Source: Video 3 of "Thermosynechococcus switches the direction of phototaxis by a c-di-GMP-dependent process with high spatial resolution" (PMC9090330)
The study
The authors place live cells of this rod-shaped, thermophilic cyanobacterium in a glass chamber on a temperature-controlled microscope stage, shine coloured LED light on them from the side, and follow how they move on the glass. They vary light colour, light intensity, temperature and genotype.

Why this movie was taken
It belongs to the temperature tests. Wild-type cells are filmed at 25°C (room temperature); the normal growth temperature is 45°C. Single panel, greyscale transmitted-light view, no fluorescent marker; in this setup cells are imaged with dim near-infrared light (about 850 nm). Green light (530 nm LED, 70 µmol m−2 s−1 in the matching figure) comes from the right side of the image and is turned on at time 0; a 'Green ON' label marks illumination. The printed clock, read as min:s, runs from −01:00 to 23:54. Field 750 × 563 µm, 640 × 480 pixels, so about 1.17 µm per pixel.

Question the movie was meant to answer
How, if at all, do the position, movement and arrangement of the cells change at 25°C before and during green light from the right?

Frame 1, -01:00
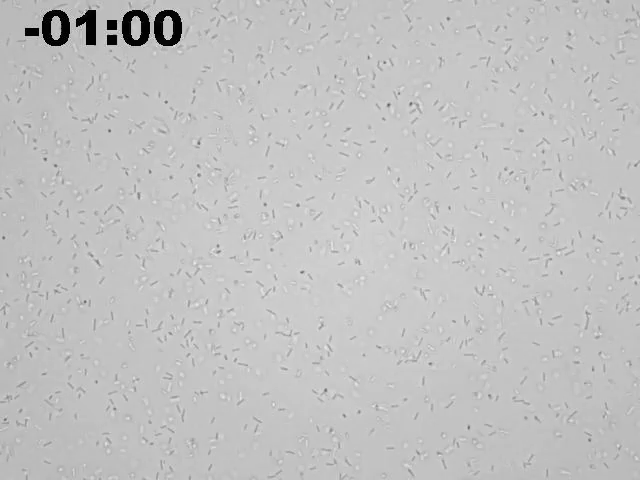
These rods are single *Thermosynechococcus vulcanus* cells, photosynthetic bacteria resting on glass. They have no flagella. In rod-shaped cyanobacteria of this kind, movement comes from type IV pili: thin fibres extend near the cell poles, stick to the surface and retract, hauling the cell along. Phototaxis adds steering, because photoreceptors sense light colour and direction and set where the pili act. In this species, cyanobacteriochrome receptors that compare blue with green are known to tune the response, partly through the second messenger cyclic di-GMP. Pili and receptors are not visible here; only cell bodies are. The test is whether this machinery can move and steer cells 20°C below their growth temperature, where ATP supply, pilus motors and signalling should all probably run slower.

One minute before green light, the cells are dispersed across the glass, mostly singly, with a few touching or lying end to end, the latter perhaps recent divisions. Their long axes point every way, so the population shows no shared orientation and no crowding toward the future light side. Most lie flat; the compact dark dots are probably cells standing on a pole, and the pale, blurred ones lie out of focus, perhaps unattached. One frame cannot show whether any are moving.

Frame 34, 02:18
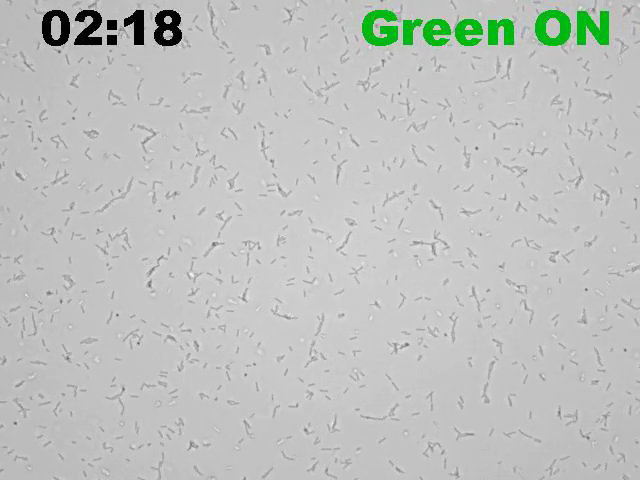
The cells have begun to gather into small groups, and lamp-on marks the change. During the dark minute they only shuffle, with no preferred direction, while pale, out-of-focus cells keep coming down onto the glass; the number in view rises by about a quarter, yet they stay mostly single. From about 30 to 40 s of green, neighbours meet end to end or at an angle; by 01:15 they form short chains, and by 02:18 kinked and branched ones, so that nearly half of the visible cell area lies in groups against about a tenth before light. Division cannot do this in two minutes. Chains bend, part and rejoin within tens of seconds, so contacts are frequent but not fixed. Movement along the light path stays near zero for most of this time, and only a faint shift away from the lamp is emerging at the end.

Probably type IV pili catch neighbours as well as glass and reel them in, so the motors would still work at 25°C. Settling alone does not explain the gathering: in the study's companion movies at 45°C, settled wild-type cells link up within seconds of lamp-on, whereas cells of a mutant lacking the pilus motor PilB settle but form no chains.

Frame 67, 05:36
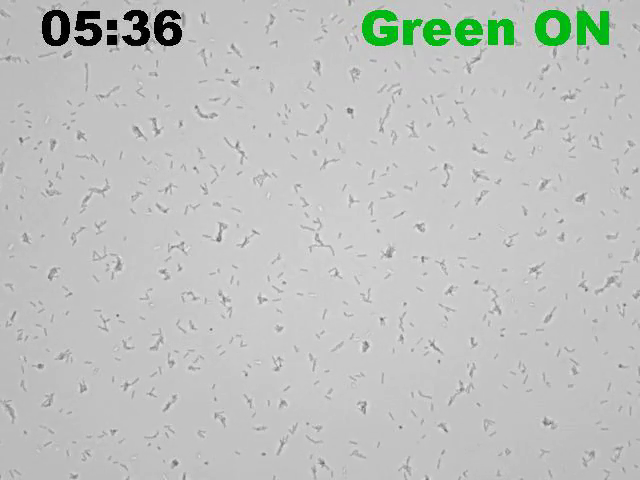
The cells are now drawing chains into denser clumps, and they have started to steer away from the lamp. The direction appears gradually: group movement is nearly unbiased until about two minutes of green, then the bias grows and levels off by about 03:30 to 04:00, at roughly 0.15 µm per second away from the light. By 05:36 most clumps that can be followed have gained 12 to 41 µm, and none has a net shift of more than a few micrometres toward the lamp. Lone rods, which moved in all directions before two minutes, now also go mostly away when they move, although about half of them stay put. So negative phototaxis begins within the first three minutes or so and does not wait for compact groups.

Gathering goes on at the same time. One kinked chain folds into a tight knot within about 30 s, then creeps roughly 15 µm away from the lamp by 05:36. Other long chains break up or swap members, and mainly compact groups persist, scattered across the field among single cells lying at all angles.

Folding this quick is probably pilus retraction between neighbours. In this species, cellulose-dependent aggregation at 31°C was measured after 48 h and occurs under blue but not teal-green light (PMC5871770), so it fits poorly here.

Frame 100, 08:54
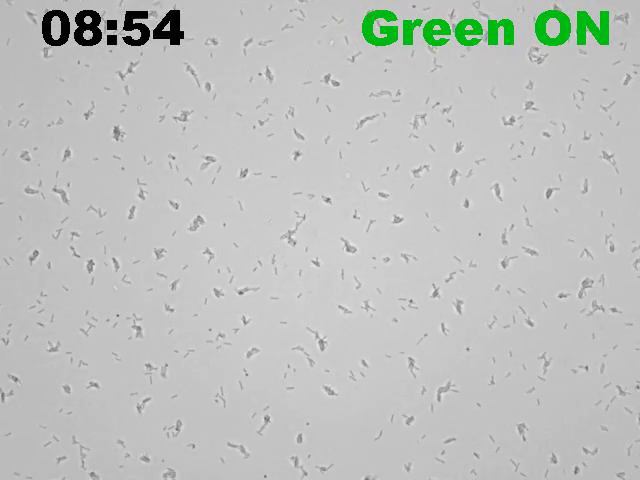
The cells keep crawling away from the lamp, now mostly as compact groups. Clumps that can be followed shift about 17 to 48 µm in this direction over some three minutes, with a median near 0.16 µm per second, about the pace reached some minutes earlier. Lone rods share the direction: roughly half stay within 3 µm, but most of those that do travel go away from the lamp, often turning end over end and appearing briefly as dots. A few dark specks stay put, and neighbouring clumps cover different distances. That favours crawling over stage drift or a uniform current, and it shows that a single cell can be steered without partners.

Gathering continues meanwhile. Two neighbouring clumps fuse within about 36 s, and open chains shorten into compact bodies, leaving wider bare glass.

If this is negative phototaxis, steering does work at 25°C but with reversed sign, since in the study's companion movies at 45°C green light alone attracts the cells and added blue reverses them, at more than twice this speed. Perhaps cold raises cyclic di-GMP: in this species the genes that make and break it are transcribed more at 31°C than at 45°C (PMC5871770), but the molecule is not reported here.

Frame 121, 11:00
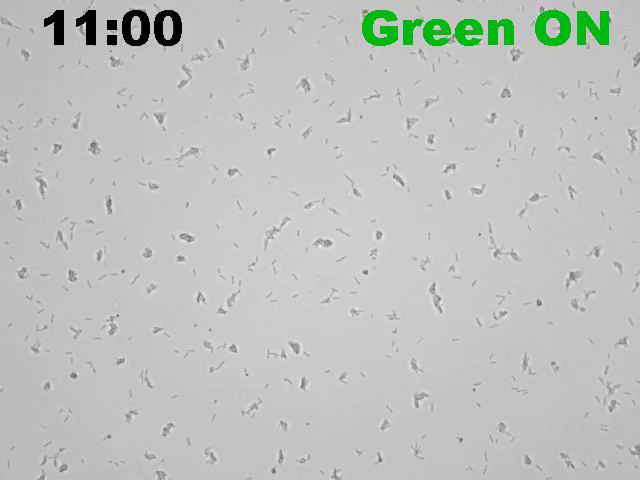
The groups keep moving away from the lamp, now at about 0.1 to 0.25 µm per second: most clumps I can follow cover roughly 10 to 30 µm in these two minutes. Several dark specks hold their positions while clumps pass, so stage drift is ruled out. Neighbours also veer sideways by different amounts, which fits crawling better than uniform flow, though fluid drag on loosely attached groups is not excluded. One of the bulkier clumps is among the faster, so added cells do not simply act as dead load; probably many members pull on the glass at once, with enough pili biased the same way.

Groups recruit each other on the way. Two neighbouring clumps join by 09:39, then tighten into one elongated body by 11:00. Elsewhere groups link into an open, branched bridge, and one long chain travels without folding, so compaction is not required for movement. Many single cells remain, lying at all angles, so shared direction shows in the groups' displacement rather than in alignment of cell bodies.

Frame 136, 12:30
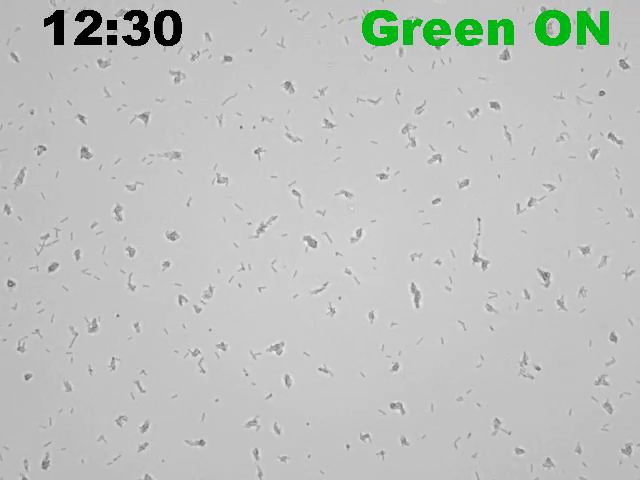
Negative phototaxis by groups continues: most clumps I can follow move about 5 to 25 µm further from the lamp in 90 s, roughly 0.05 to 0.3 µm per second, while several dark specks stay fixed. Steering is a bias, however, not a command. One elongated clump first moves with the others, then backs toward the lamp by roughly 15 to 20 µm between 11:27 and 12:03 and stalls there. Neighbours keep going, so uniform flow cannot carry them all; crawling with a shifting balance of pulls among members is the better explanation.

Shape stays equally dynamic. A zigzag chain gathers into a short body by 11:45, and a branched group pulls its arms into a knot with a straight tail. Another small group tightens, then opens again by 12:30 while still advancing, so compaction is reversible. Probably pili release and re-attach between cells as well as on glass, though the pili themselves remain unseen.

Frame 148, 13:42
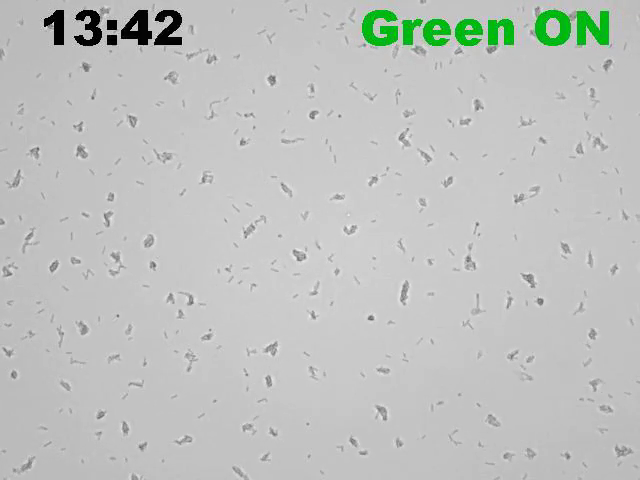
Groups are still crawling away from the lamp, and in this interval a cell in a group is far more likely to travel than a lone one. Most followed clumps advance about 3 to 22 µm in 72 s, with a median near 0.19 µm per second. Of the lone rods, nearly two thirds stay within 3 µm as clumps travel nearby; the minority that do move go mostly away from the lamp. Lone cells are therefore steered in the same direction when they move, and the still ones may be firmly stuck or inactive. Mobile lone cells may also simply be collected, which would leave the stuck ones behind.

Groups also keep remodelling as they travel. One small kinked group folds into a compact body within about 10 s near 13:06, then goes on at similar or slightly greater speed. A branched clump draws in its outstretched arm, and a trailing clump catches a slower one ahead and links to it. Retracting pili probably power both folding and travel, so compact groups may pull together better, but this movie cannot separate cause from selection.

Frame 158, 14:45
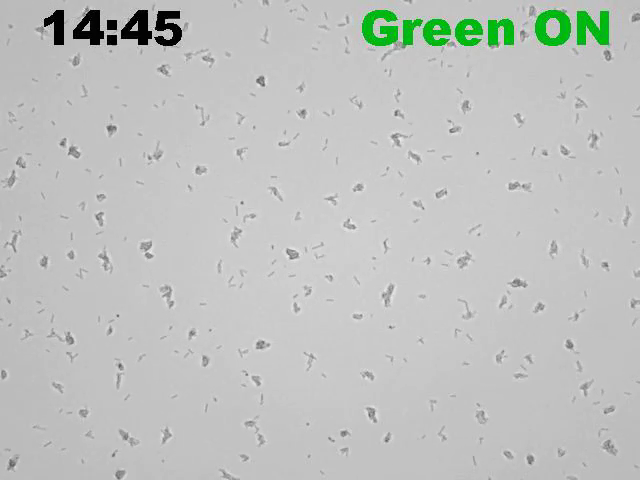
The groups continue their negative phototaxis, most advancing about 3 to 18 µm in 63 s (a median near 0.18 µm per second), while more than half of the lone rods stay essentially in place. Travel can be jerky: one clump creeps at about 0.3 µm per second until 14:27, then within 18 s collapses into a darker, compact body and shifts roughly 15 µm, partly sideways. Some of that shift is the folding itself, probably as pili retract against neighbours and glass together.

Groups exchange members in both directions. A small clump moves mainly across the light path and joins a bulkier neighbour, so local attraction or chance contact can override the light bias. Elsewhere, one clump separates from its side arm, yet both pieces advance about 15 µm away from the lamp. The detached piece is only a few cells. Together with the lone rods that still travel away from the lamp, it shows that large, tight packing is not required for directed movement, but not how direction is sensed.

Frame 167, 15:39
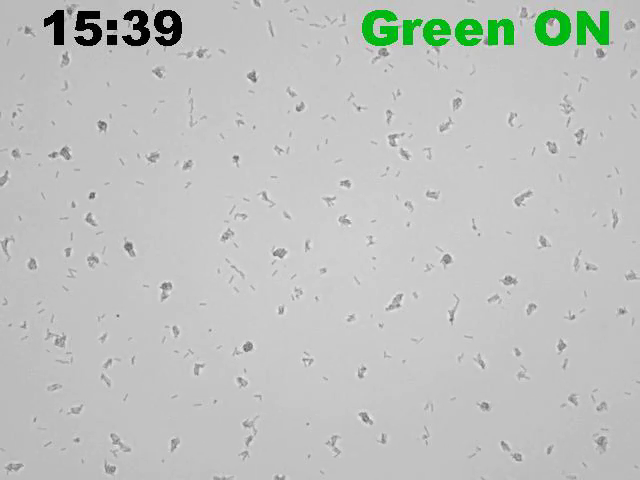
The groups keep crawling away from the lamp while they restructure: most clumps I can follow advance about 6 to 20 µm in 54 s, or 0.1 to 0.4 µm per second, past lone rods that stay put. Two touching clumps fuse by 15:03, and the joint body is among the fastest, so fusion again costs no speed. A nearby bulky group draws in its long arm but gains only about 5 µm, so compaction does not guarantee travel. One elongated clump swings round and shifts slightly toward the lamp, again a sign of competing pulls.

Assembly also runs in reverse. A zigzag chain opens into a gapped string yet still moves away, which further weakens the need for tight packing. Elsewhere loose rods line up end to end with little net drift.

One rod seems to become a dark dot at 15:21 and a rod again by 15:39, supporting the view that such dots are cells standing on a pole, probably held there by polar pili.

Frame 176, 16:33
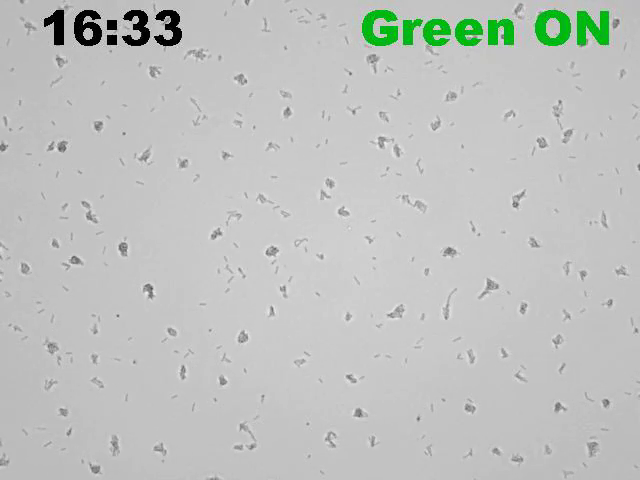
Groups keep crawling away from the lamp and now collect cells lying in their path. Most followed clumps advance about 5 to 23 µm in 54 s (0.1 to 0.4 µm per second), while one stays nearly in place and another shifts mainly sideways. One two-lobed clump creeps toward a stationary lone rod until 16:24; within the next 9 s it contracts, jumps roughly 8 µm and reaches the rod, which is no longer separate. Probably pili linked them and retracted, perhaps using the attached rod as an anchor, though folding contributes to the jump. So a motionless lone cell can be recruited, not only mobile ones.

Elsewhere, a clump nearer the lamp catches a chain ahead by 15:57 and travels on as a branched body. A small compact group instead unfolds and moves across the light path to touch a nearly stalled neighbour. Local contacts therefore still compete with the light bias. Gathering also continues through collisions, since faster groups run into slower cells.

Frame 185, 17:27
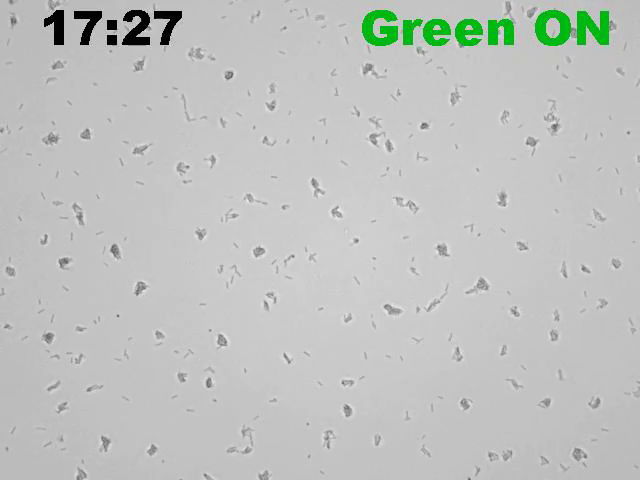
The groups keep up their negative phototaxis, most advancing about 1 to 17 µm in 54 s (a median near 0.18 µm per second), while three quarters of the lone rods and a dark speck stay fixed. Pull need not be shared evenly within a group: one long chain swings round as its far end moves roughly 20 µm away from the lamp and its other end lags, probably because pili haul mainly at one end.

Shape and travel are again only loosely coupled. One small group tightens into a dark knot by 17:09 and reopens by 17:27, advancing throughout, whereas a nearby compact clump loosens and gains almost nothing. A bulky clump and the smaller one just ahead become one body after 17:09. An L-shaped chain, assembled by 16:51, then hardly moves.

One lone rod apparently becomes a dot and then a rod again about 9 µm farther from the lamp. If it is the same cell, it belongs to the minority of single cells that still travel in this direction, and it probably stands on a pole on the way.

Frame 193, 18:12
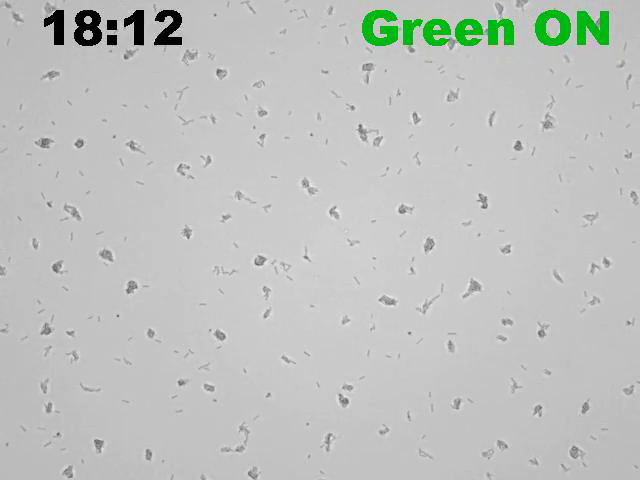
The clumps continue negative phototaxis, most followed ones advancing up to about 15 µm in 45 s (a median near 0.17 µm per second), though one bulky group shifts mainly sideways. Single cells show the same bias on a smaller scale. One lone rod beside a clump stays put until 17:45, then travels roughly 13 µm away from the lamp, lying flat, and appears as a dot only at 18:12. Across the field about three quarters of the lone rods remain still, while the few that travel go almost all away from the lamp. Neither partners nor standing on a pole is therefore required, and group membership probably raises the chance of moving rather than enabling it.

Contact can also stop a group. A small clump contracts and moves about 13 µm by 17:45, meets the string of cells beside the L-shaped chain, then opens out and stalls. Pili gripping those stationary neighbours are probably the brake. That L-shaped chain itself loosens and develops gaps, while two touching clumps nearer the lamp merge into one compact, still advancing body.

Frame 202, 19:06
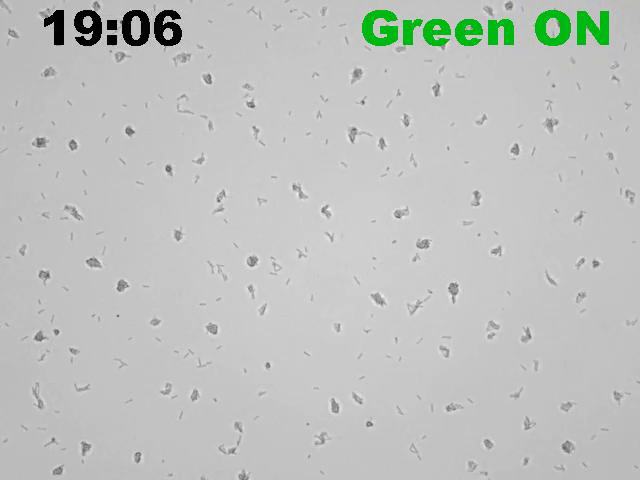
The clumps continue negative phototaxis, most followed ones advancing about 5 to 25 µm in 54 s (0.1 to 0.45 µm per second), while lone rods and a dark speck stay fixed. One open, hooked clump holds still until 18:30, creeps, then between 18:57 and 19:06 collapses into a dark body and shifts about 8 µm. Another first slides sideways and spreads out, balls up between 18:48 and 18:57 with a similar jump, and then pauses. Jumps coincide with folding, so part of this travel is probably the group's centre shifting as pili reel trailing cells inward, rather than steady crawling on glass.

Partners also part: one clump pulls away from its neighbour, trailing a thin arm of cells, and advances roughly 12 µm while that neighbour stays behind. Probably adhesion between them yields to stronger pull on one side. By contrast, scattered rods link into a hooked chain that goes almost nowhere, so linking alone does not produce directed movement.

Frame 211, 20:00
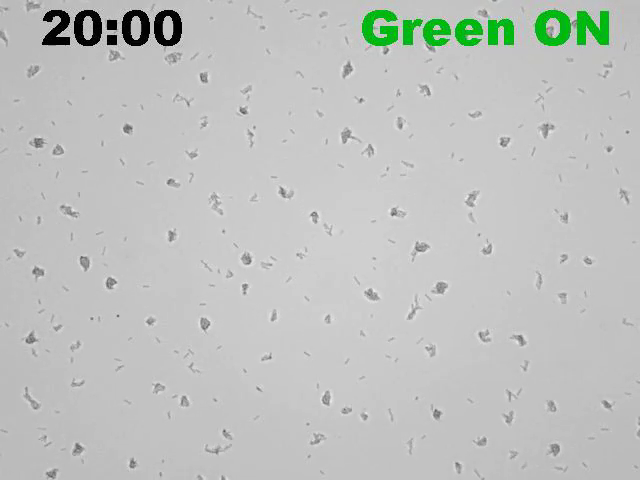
The clumps continue negative phototaxis, most followed ones advancing about 3 to 20 µm in 54 s (up to roughly 0.35 µm per second), while many lone rods and a dark speck stay fixed. The population is not speeding up: several dark, compact clumps gain only a few micrometres, so tightness alone does not set the pace. One dark knot gradually opens as it moves about 16 µm across the light path, so loosening need not stop movement, although the light bias is lost for that clump.

Open chains again deform without travelling. A hooked chain breaks, and one piece bends into a triangular loop by 19:33, then opens by 20:00 almost in place. Nearby rods fold into a small ring, also with little advance. Cell-to-cell pulling can probably reshape such groups without enough coordinated grip on glass. Elsewhere, a tailed clump reaches a branched chain, briefly links to it, then parts by 20:00, consistent with reversible attachment, perhaps by pili.

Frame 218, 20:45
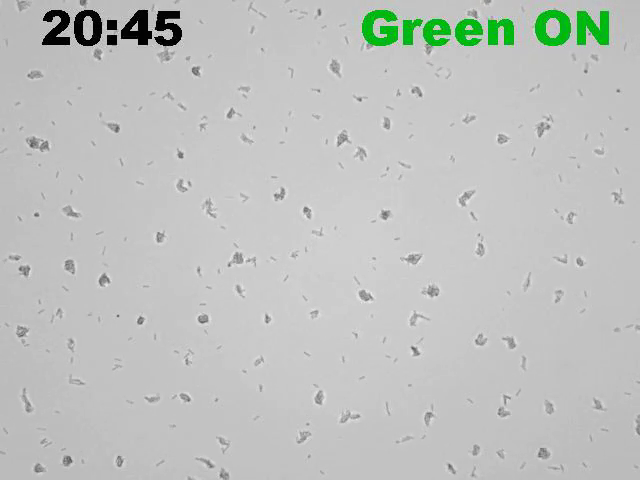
The groups continue their negative phototaxis, most followed ones advancing about 4 to 18 µm in 45 s (0.1 to 0.4 µm per second) past lone rods that stay put. One compact clump stays nearly still until 20:09, then by 20:27 has a thin arm of cells pointing away from the lamp, and its body shifts roughly 12 µm. The arm is at the front, so this resembles leading cells hauling the rest, probably by pili gripping glass or a nearby rod, though it may simply be unfolding.

Local contact again overrides the light bias: another clump meets a pair of rods on its lamp side, shifts about 10 µm toward the lamp, and curls around them. A V-shaped group folds into a dark knot by 20:27, advances while folding, then nearly pauses. Unequal speed also brings groups together, as a trailing clump closes on a slower one ahead until they touch.

A lying rod or short pair becomes a dot after moving about 8 µm across the light path, so small units can move without steering.

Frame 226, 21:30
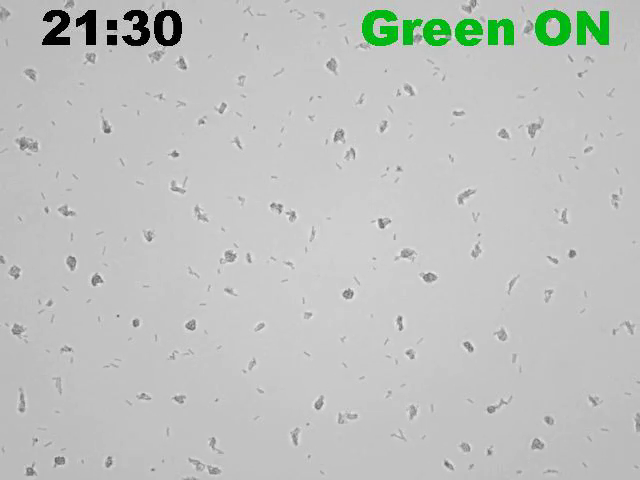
The clumps continue negative phototaxis, most advancing up to about 15 µm in 45 s (a median near 0.19 µm per second) past lone rods that stay put. Most of this is steady creeping without any large change of shape, but some groups move in bursts. One loose clump advances roughly 17 µm by 21:12 as it rounds up into a dark, compact body, then almost pauses. A branched group creeps with its arm spread until 21:21, then folds within about 9 s as its centre shifts some 7 µm. Pilus retraction probably drives both, with part of the gain being cells pulled inward; the pause may mean that pili must release and re-grip.

Light direction remains only one influence. A bulky clump moves about 16 µm, almost entirely across the light path, while two others converge until they nearly touch. A small T-shaped group draws together into a narrow, side-by-side bundle by 21:21 with little advance, and a dark, compact pair or trio opens into a lying spindle. Alignment between cells is therefore another possible outcome of local pulling, separate from steering.

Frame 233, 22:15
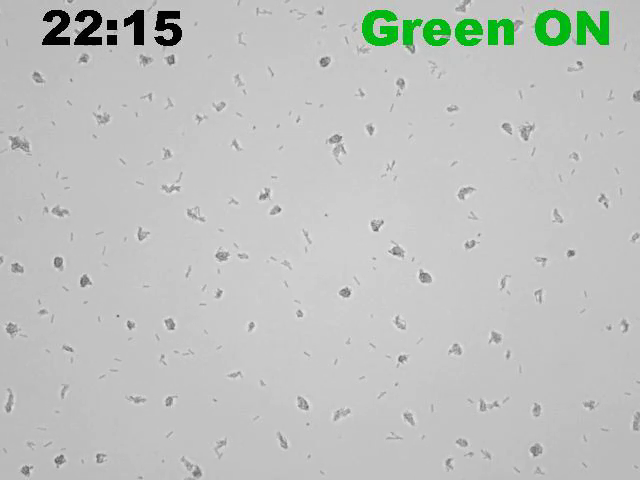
The clumps continue negative phototaxis, most followed ones advancing up to about 15 µm in 45 s (a median near 0.16 µm per second), while most lone rods and a dark speck stay fixed. Others enter the field from the lamp side, so the drift probably extends beyond the imaged area. Direction remains probabilistic: one compact clump moves about 9 µm toward the lamp in small, steady steps, and a dense group in the middle gains only about 3 µm. A shared current would explain neither.

Unfolding is prominent now. A dark body with a tail loosens by 21:48 and spreads into a ragged group while its centre shifts about 10 µm toward the tail, mainly across the light path. A small knot opens similarly but still advances. Cells in the tail may be pulling the rest after pili between cells release.

Proximity does not guarantee fusion. The two converging clumps separate again while both advance, whereas another pair joins as the rear clump catches its slower neighbour.

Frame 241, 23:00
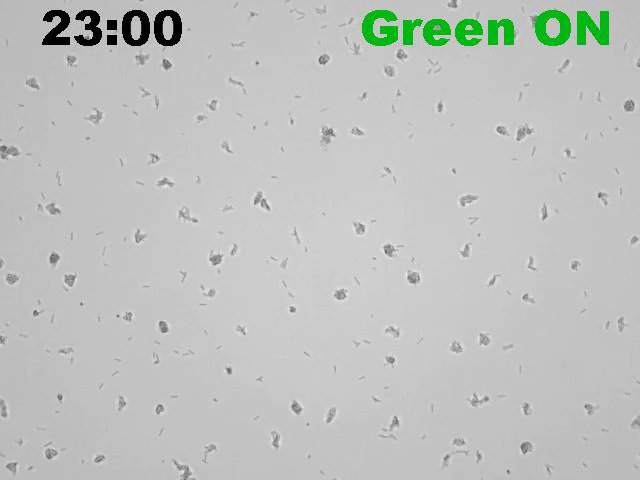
The clumps continue negative phototaxis, most followed ones advancing about 5 to 20 µm in 45 s (up to roughly 0.45 µm per second), while one dense clump barely moves and another shifts mainly across the light path. The clearest exception is a short bent unit of about two cells beside a clump, which travels roughly 20 µm toward the lamp as its neighbour moves away. Small units can therefore move as fast as clumps but against the bias, so motor activity and steering are separable here.

A Y-shaped group zips into a narrow side-by-side bundle by 22:42 and advances about 14 µm, so alignment need not cost travel. Another small group folds into a dark dot, then reopens with little gain, consistent with pili pulling and releasing.

Two neighbouring clumps touch by 22:33 and stay together. Recruitment is not automatic, however: a bulky clump moves off and leaves a lone rod at its edge, probably too weakly linked or too firmly stuck to glass.

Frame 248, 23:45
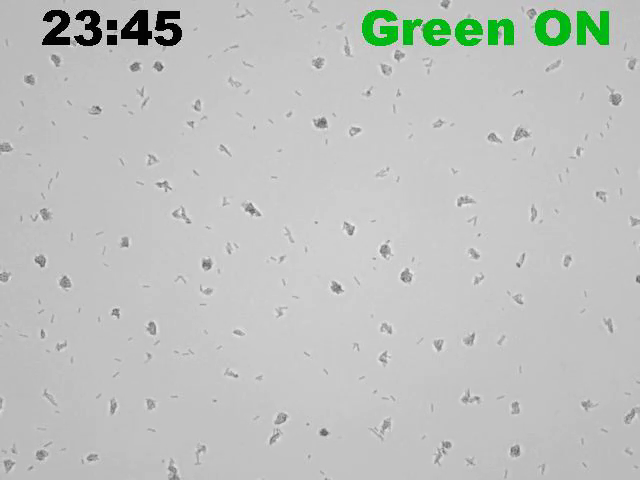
The groups are still moving away from the lamp at nearly 24 minutes, with no sign of tiring: followed clumps advance up to about 15 µm in 45 s, with a median near 0.18 µm per second, much as they did twenty minutes earlier. So at 25°C both the motors and the directional bias keep running. The lone rods have changed instead: about four in five now stay fixed, against roughly half in the first ten minutes. The number that stay still has hardly altered, while the mobile ones have become scarce. Probably mobile cells join groups or travel out of view, leaving those that are stuck.

Contact matures into fusion: the two clumps that touched earlier become one elongated body by 23:27 and shift about 12 µm. A nearby dark clump draws in its pale tail by 23:27, probably as pili retract between members. Another group folds into a knot by 23:36 but moves roughly 19 µm mainly across the light path, so folding force carries no direction of its own. One compact dot opens in place, whereas a second opens while advancing about 14 µm, again separating shape from travel.

A trailing clump nearly reaches a stalled one, so unequal speed still promotes gathering. The lamp is not switched off again, so reversal in darkness remains untested here.

